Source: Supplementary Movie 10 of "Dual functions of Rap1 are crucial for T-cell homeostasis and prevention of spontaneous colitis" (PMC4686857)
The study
The authors perfuse lymphoid cells over endothelium in a flow chamber and test how Rap1 and proteins linked to it affect the way cells interact with the surface. LOK is a lymphocyte kinase that phosphorylates ERM proteins (ezrin, radixin, moesin), which link the plasma membrane to actin.

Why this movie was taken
It shows mouse BAF pro-B cells carrying human L-selectin and LFA-1, with Rap1a and Rap1b knocked down, and infected with lentivirus encoding active LOK (FLAG-tagged kinase domain). Movie 9 is the control-lentivirus counterpart. According to the methods, cells are infused at 2 dyne cm-2 and 37 °C over a TNFα-treated monolayer of the human endothelial line LS12, and filmed by phase contrast with a 10x objective. Single grey panel, no fluorescent marker, clock or scale bar. The methods give a 3.3-ms recording interval; the movie's playback timing is not stated. Whether the chemokine CXCL12 is present is not stated for this movie.

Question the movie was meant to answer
How do Rap1-knockdown cells expressing active LOK behave on the endothelium under flow: do they pass by, roll or stop, how often and how fast?

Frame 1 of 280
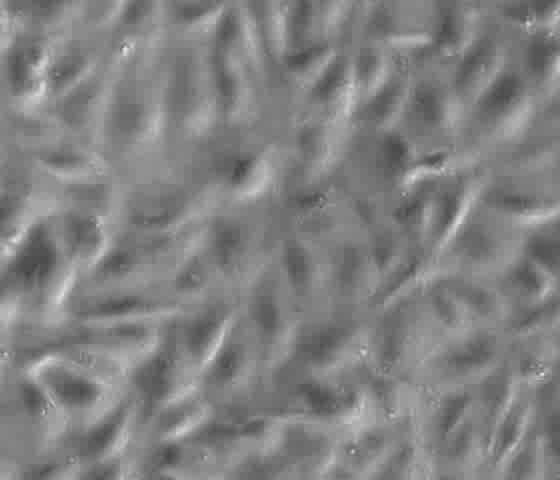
The wall of this model vessel is a living sheet of human LS12 endothelial cells, over which suspended BAF pro-B cells are driven by flow. Spindle-shaped, closely packed endothelial cells fill the field; their thicker bodies and edges supply most of the phase contrast. In vessels generally, L-selectin on lymphocyte microvilli forms brief, force-bearing bonds that let a cell tether and roll. LFA-1 then binds ICAM-1, which TNFα raises on endothelium, and once activated can slow or arrest the cell. GTP-bound Rap1 normally promotes that activation.

Here both Rap1 isoforms are depleted and active LOK is added. LOK should phosphorylate ERM proteins, tying the membrane to cortical actin, which could affect microvilli, receptor placement and cortical stiffness. The test is whether this changes capture, rolling speed or stopping compared with the control-lentivirus cells.

At this moment the monolayer looks continuous, with no round cell obviously attached. A short, straight streak near its upper edge is probably one BAF cell smeared by fast transport, though a single frame cannot show its motion. A few small, rounded or granular bodies lie on the sheet, including one near the centre; they might be BAF cells, but could equally be endothelial granules or debris. Adhesion remains unjudged until these objects can be followed.

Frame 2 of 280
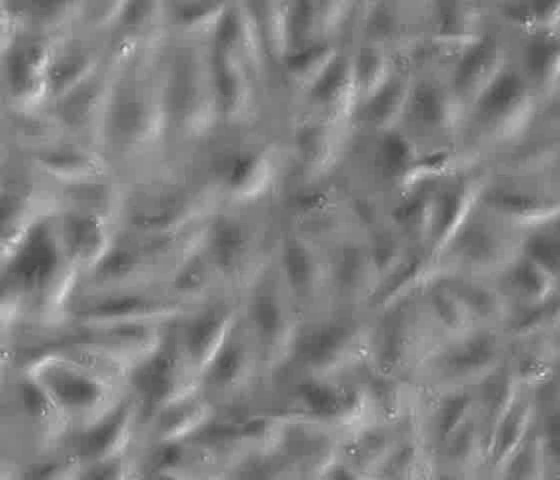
One BAF cell is probably being carried past by the flow without being held by the endothelium. Near the upper edge of the monolayer, the short, straight streak has advanced by about its own length between frames, so the two positions lie nearly end to end. That fits a rounded cell smeared along its path during the exposure, and it fixes which way is downstream.

A cell bound through L-selectin should be braked and look more compact, so at this point any bonds are absent or too brief to slow it noticeably. It may simply be travelling above the reach of its microvilli, so one pass says nothing yet about Rap1 loss or active LOK. Absolute speed cannot be given without a scale and a reliable frame interval.

The endothelial cells and the small granular bodies on them stay put, leaving debris, endothelial granules or already arrested cells all possible for those bodies.

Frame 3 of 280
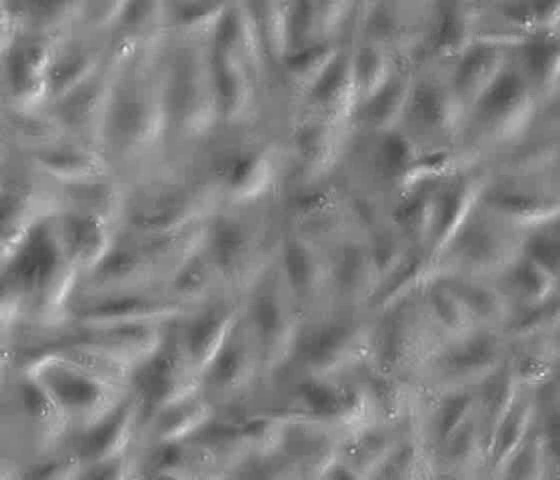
The same probable BAF cell is still carried along by the flow, with no sign that the endothelium is braking it. Its streak has again advanced downstream by about its own length, on the same straight line and without shortening. Two successive steps of similar size suggest steady transport. A cell rolling on L-selectin usually moves much more slowly and jerkily, because bonds form at its front and break at its rear. Any catch lasting a good part of a frame should have shortened the streak or the step, although briefer contacts could be missed.

This cell gives no evidence of tethering, but it may be passing above the reach of its microvilli, so its passage does not show that Rap1 loss or active LOK prevents capture. The endothelial sheet and the granular bodies on it are unchanged, and no newly stopped cell is evident.

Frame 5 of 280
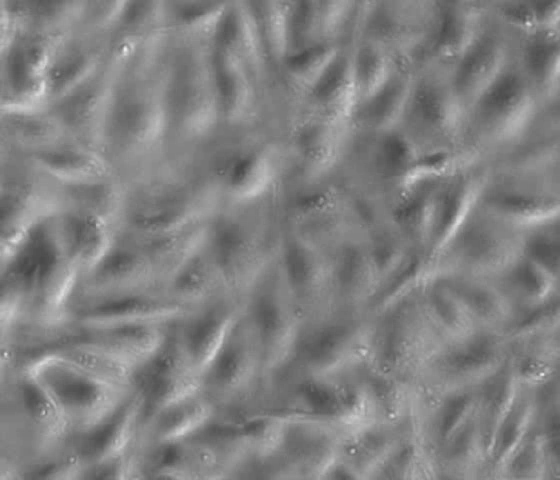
The first probable BAF cell has left the field downstream without being captured: its streak reached the downstream edge one frame after the last note and is now gone, having kept to its straight path without visibly slowing. For the stretch of endothelium it crossed while in view, any L-selectin contacts were too few or too short-lived to hold it against the flow.

A second BAF cell is probably now arriving from upstream, since a short, flow-aligned streak has appeared at the upstream edge, on a different path lower in the field. It is smeared like the first, which suggests it is also moving fast, but a single position cannot show whether the endothelium will brake it.

The endothelial cells have not moved. Granules on them look crisper because the picture sharpened, so they are not newly attached cells. One completed pass is too few to judge how active LOK affects tethering.

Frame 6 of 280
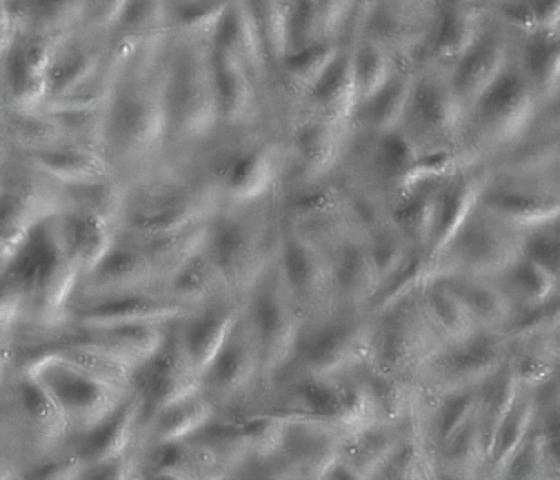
The second probable BAF cell is also being swept downstream without visible braking. Its streak has left the upstream edge and now lies just beyond its old position, on nearly the same line. Because the two positions almost meet end to end, the cell was probably moving through most of the exposure. The step is several times the streak's width, which roughly reflects the cell's diameter. A cell rolling on L-selectin would normally creep forward much less, held back by bonds at its rear until they break. The part of the monolayer it has crossed has therefore not held it.

Part of its path upstream was out of view, so its full speed on entry is unknown. It may still tether further along, or be travelling too high for its microvilli to reach the endothelium.

The endothelial cells and their granules stay in place, and no cell has newly stopped. Two fast transits still cannot show whether active LOK changes capture.

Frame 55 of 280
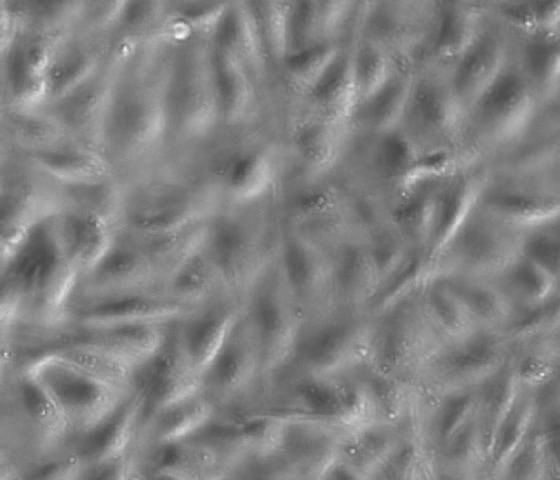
A BAF cell is now rolling on the endothelium, the first clear interaction in these notes. It came into view at about frame 42 near the top of the monolayer, already braked. It covered between half and about one cell diameter per frame, now compact, now smeared, and from frame 52 it has been a sharp ring advancing by just under half a diameter per frame. Cells passing freely cover two to three diameters per frame or more, so adhesive bonds are very probably holding this one back. The first tether probably formed upstream, out of view.

Uneven but continuing advance fits rolling, in which bonds at the rear break while new ones form ahead, rather than arrest. L-selectin is the likely main brake. LFA-1 could contribute, but without Rap1 it may be poorly activated, and this unlabelled movie cannot separate the two.

The second fast cell crossed the whole field at a steady pace and left at about frame 17, and some six others have since swept over without slowing. So active LOK with Rap1 depleted does not abolish rolling; whether it changes its frequency needs the control. No cell has arrested, and the monolayer is unchanged.

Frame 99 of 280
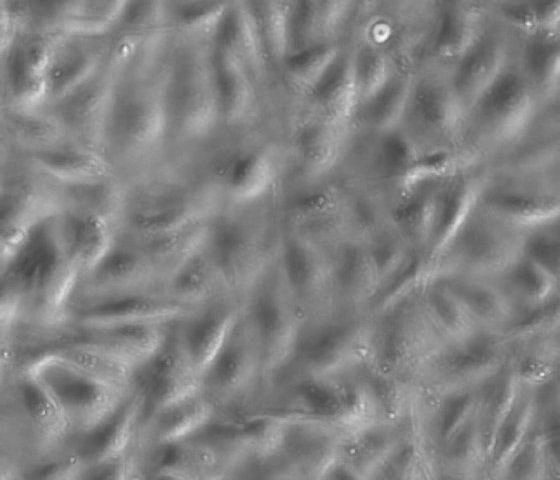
The captured BAF cell is still rolling on the endothelium, in a stop-and-go fashion, and has not arrested. The same ring has travelled nearly twelve cell diameters along one flow line since the last note, about a quarter of a diameter per frame on average. It lunged by most of a diameter per frame around frames 58 and 59, almost stood still from 72 to 75, and moved off again; its latest steps are small and even, about one-sixth of a diameter. In rolling neutrophils the breaking of a load-bearing membrane tether causes just such a sudden advance (PMC8230032), so L-selectin bonds probably load, fail and re-form here too. A transient LFA-1 contribution to the pauses is possible, but the cell kept escaping, which argues against a firm hold.

About a dozen other BAF cells swept past meanwhile. One on a neighbouring path covered about three diameters per frame, roughly twenty times the roller's latest pace, and left unbraked; several left long, faint streaks at four to seven diameters per frame, probably higher in the flow. A further fast streak has just entered upstream, close to the roller's path. Height above the endothelium, receptor level or LOK expression could explain why only one is held. The monolayer is unchanged.

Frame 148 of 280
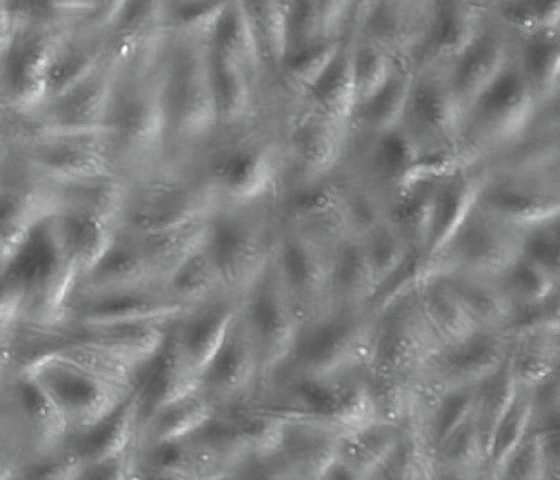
The rolling BAF cell never arrested: it sped up and rolled off the downstream edge at about frame 121. Until frame 105 it crept at about one-sixth of a diameter per frame; then it advanced by half a diameter or more in most frames, smearing as it went, with a short slowing at frames 114 and 115 before a last run of nearly a diameter per frame. The change began as a fast cell on almost the same line caught up and passed within about one cell width. A push or local flow disturbance from that neighbour may have broken some bonds, but the cell had also lunged earlier with no neighbour, and sparser ligand downstream is equally possible. Renewable, probably L-selectin-dominated bonds fit this better than a firm LFA-1 hold.

Every other cell in this stretch was carried past unbraked. Two crossed the downstream half of the monolayer at a steady two to three diameters per frame. A third, just in from upstream, leaves a longer, fainter streak at about four diameters per frame, and a shorter streak has appeared near the upper edge. Flow is faster farther from the wall, so these differences probably reflect height.

The monolayer holds its arrangement; granules look sharper after a small focus shift, not because cells attached.

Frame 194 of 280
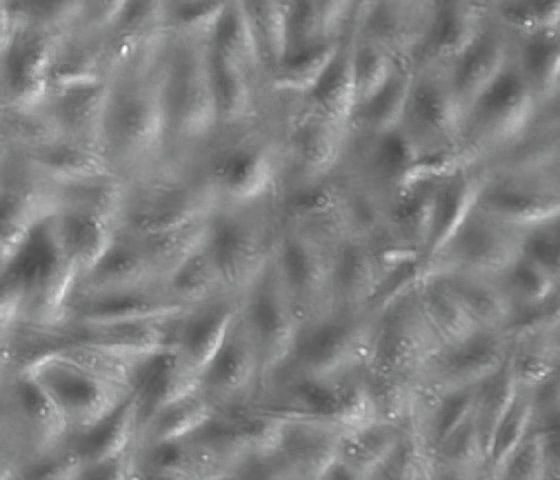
The BAF cells in view are being transported past the endothelium rather than rolling or stopping on it. Four can be followed over the last few frames. One crossing the middle of the monolayer advances about two cell diameters per frame, the slowest of the freely passing cells so far, while three on paths nearer the upper edge cover about two and a half to three; one of these has already left downstream. Each streak begins about where its last ended, with only small step-to-step variation, so no tether held a cell for a good part of a frame.

The central cell's slower pace and stronger contrast probably place it nearer the wall. Brief L-selectin contacts could add drag, but its steady pace gives no direct sign of them. A longer, faint streak over the lower upstream endothelium, moving at four to five diameters per frame, is probably a faster cell higher in the flow.

No ring, moving or stationary, has appeared since frame 148, so this stretch contains neither visible rolling nor arrest. So far, active LOK without Rap1 has allowed one clear rolling event but no firm, LFA-1-type stop.

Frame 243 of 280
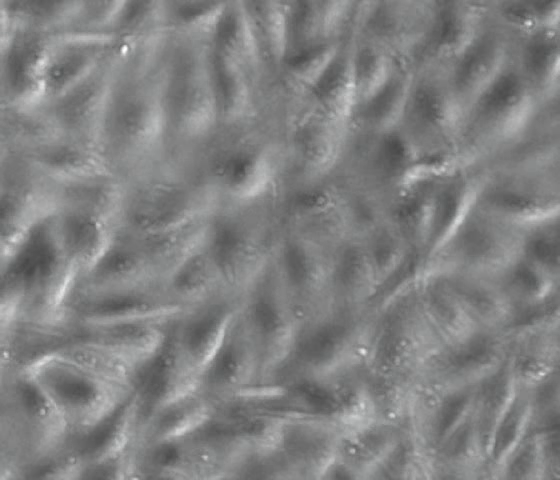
The BAF cells in view are again being carried over the endothelium without tethering. One enters upstream, low on the monolayer, and over six frames crosses nearly half of it in steps of about two and a half cell diameters, each streak starting about where the last ended. Its pace varies only slightly and it never rounds up into a compact ring, as the earlier roller did, so any L-selectin contacts were too brief to brake it noticeably. A second cell leaves downstream at a similar pace. A third, near the upper edge, moves somewhat faster, at about three diameters per frame, as a longer, fainter streak, probably farther from the wall. The other cells that crossed since frame 194 also passed without a pause, and none became a ring.

The endothelial arrangement is unchanged. One small round body near the upper upstream edge has sat on the same spot since the first frame, so it belongs to the monolayer or is debris, not a newly arrested cell. Rolling is rare among these cells. Whether active LOK made it rarer or commoner needs the control, and cells too high to touch endothelium should not count as failed captures.

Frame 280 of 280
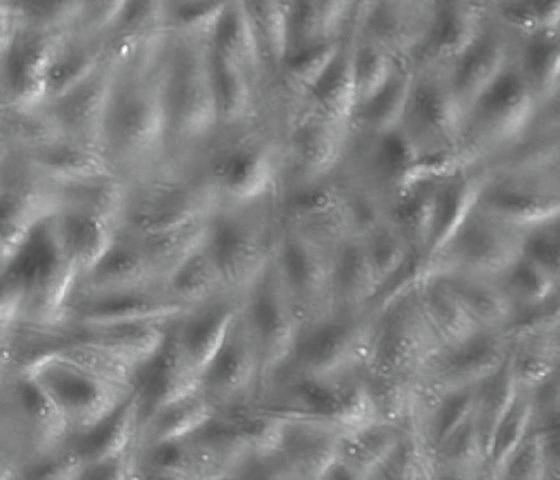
No BAF cell is bound to the endothelium as the movie ends. The two cells crossing at frame 243 kept their pace and left downstream by about frame 251. Three more then passed unbraked: two at about three diameters per frame and one much faster along the upper edge. The last six frames are empty of passing or rolling cells, and the small round body near the upper upstream edge is unchanged.

Across the whole movie almost every cell passed, one rolled, and none arrested. Lack of Rap1-GTP would probably leave LFA-1 poorly activated, which could explain the absence of stops. The scarcity of rolling is more telling: the control-lentivirus movie of Rap1-depleted cells shows about four cells rolling at a time over what looks like the same stretch of monolayer. Active LOK may therefore limit rolling. Membrane tethers lower the force on each adhesive bond, and ERM linkers help set how strongly membrane sticks to cortex (PMC8230032), so more phosphorylated ERM could make tethers harder to pull and bonds quicker to fail. ERM proteins also build the microvilli and anchor the receptors that help tethering (PMC6527602), so the opposite effect was conceivable. Neither mechanism is visible here.

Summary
Flow drives BAF pro-B cells over a TNFα-activated endothelial sheet. A cell slows only if receptors reach endothelial ligands and form bonds fast enough; L-selectin generally supports rolling, and activated LFA-1 supports stopping.

Some 55 cells can be followed passing as streaks. About two thirds cover two to three and a half cell diameters per frame, and the rest four to nearly eight. One cell behaved differently. It came into view at about frame 42, already braked, and became a compact ring by frame 52. It then crept in stop-and-go steps averaging a quarter of a diameter per frame, slowing to one-sixth by frame 99. After frame 105, as another cell overtook it closely, it sped up to about half a diameter per frame and rolled out of view at about frame 121. No other cell rolled and none stopped. The endothelium kept its arrangement, and no cell was bound at frame 280.

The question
Nearly all Rap1-depleted cells given active LOK passed by; one in about 56 rolled, and none visibly stopped. The roller moved at roughly one-tenth to one-twentieth of the pace of nearby passers. Movie 9, with control lentivirus, supplies the comparison: over what appears to be the same monolayer, at least a dozen Rap1-depleted cells roll, about four at any moment against 0.3 here, although no more cells pass. So in this pair of movies active LOK goes with far less rolling. In the earlier pair, Rap1-depleted cells roll in numbers (Movie 2) while Rap1-sufficient cells hardly do (Movie 1), so active LOK moves depleted cells back toward the Rap1-sufficient behaviour. These are single movies, many passers may have been too high to touch, and one roller cannot give a speed distribution. Absolute speed needs a scale and a confirmed frame interval. With cells of about 10 to 12 µm, the stated 3.3 ms would have passers moving near 9 mm/s, too fast beside the wall at 2 dyne cm-2; about 33 ms would fit better, but that is a guess.

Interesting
Rap1 loss with control virus gives more rolling, not less, although Rap1 is best known for activating LFA-1, and active LOK counters it. Rap1 may therefore also restrain rolling through LOK and ERM proteins. Tethers reduce the force on adhesive bonds and depend on membrane-to-cortex adhesion, to which ERM proteins contribute (PMC8230032), so tighter linkage might make rolling fail. The difference in rolling is clear in these movies; the mechanism is a guess. Phospho-ERM staining, kinase-dead LOK and tether-pulling measurements would test it.

The roller sped up just as a passing cell overtook it within about one cell width. Contact or disturbed flow may have broken bonds, but lunges also occurred with no neighbour, so one coincidence is weak evidence. Comparing many rollers with and without close passers, at a higher frame rate, would separate chance from effect.

Passing cells fell into a slower and a faster group. Height is the likelier cause, and fleeting selectin contacts below the frame resolution could slow the near-wall group. The difference is clear, the drag speculative. Faster imaging with and without L-selectin-blocking antibody, with height measured, would show whether the slow passers speed up.

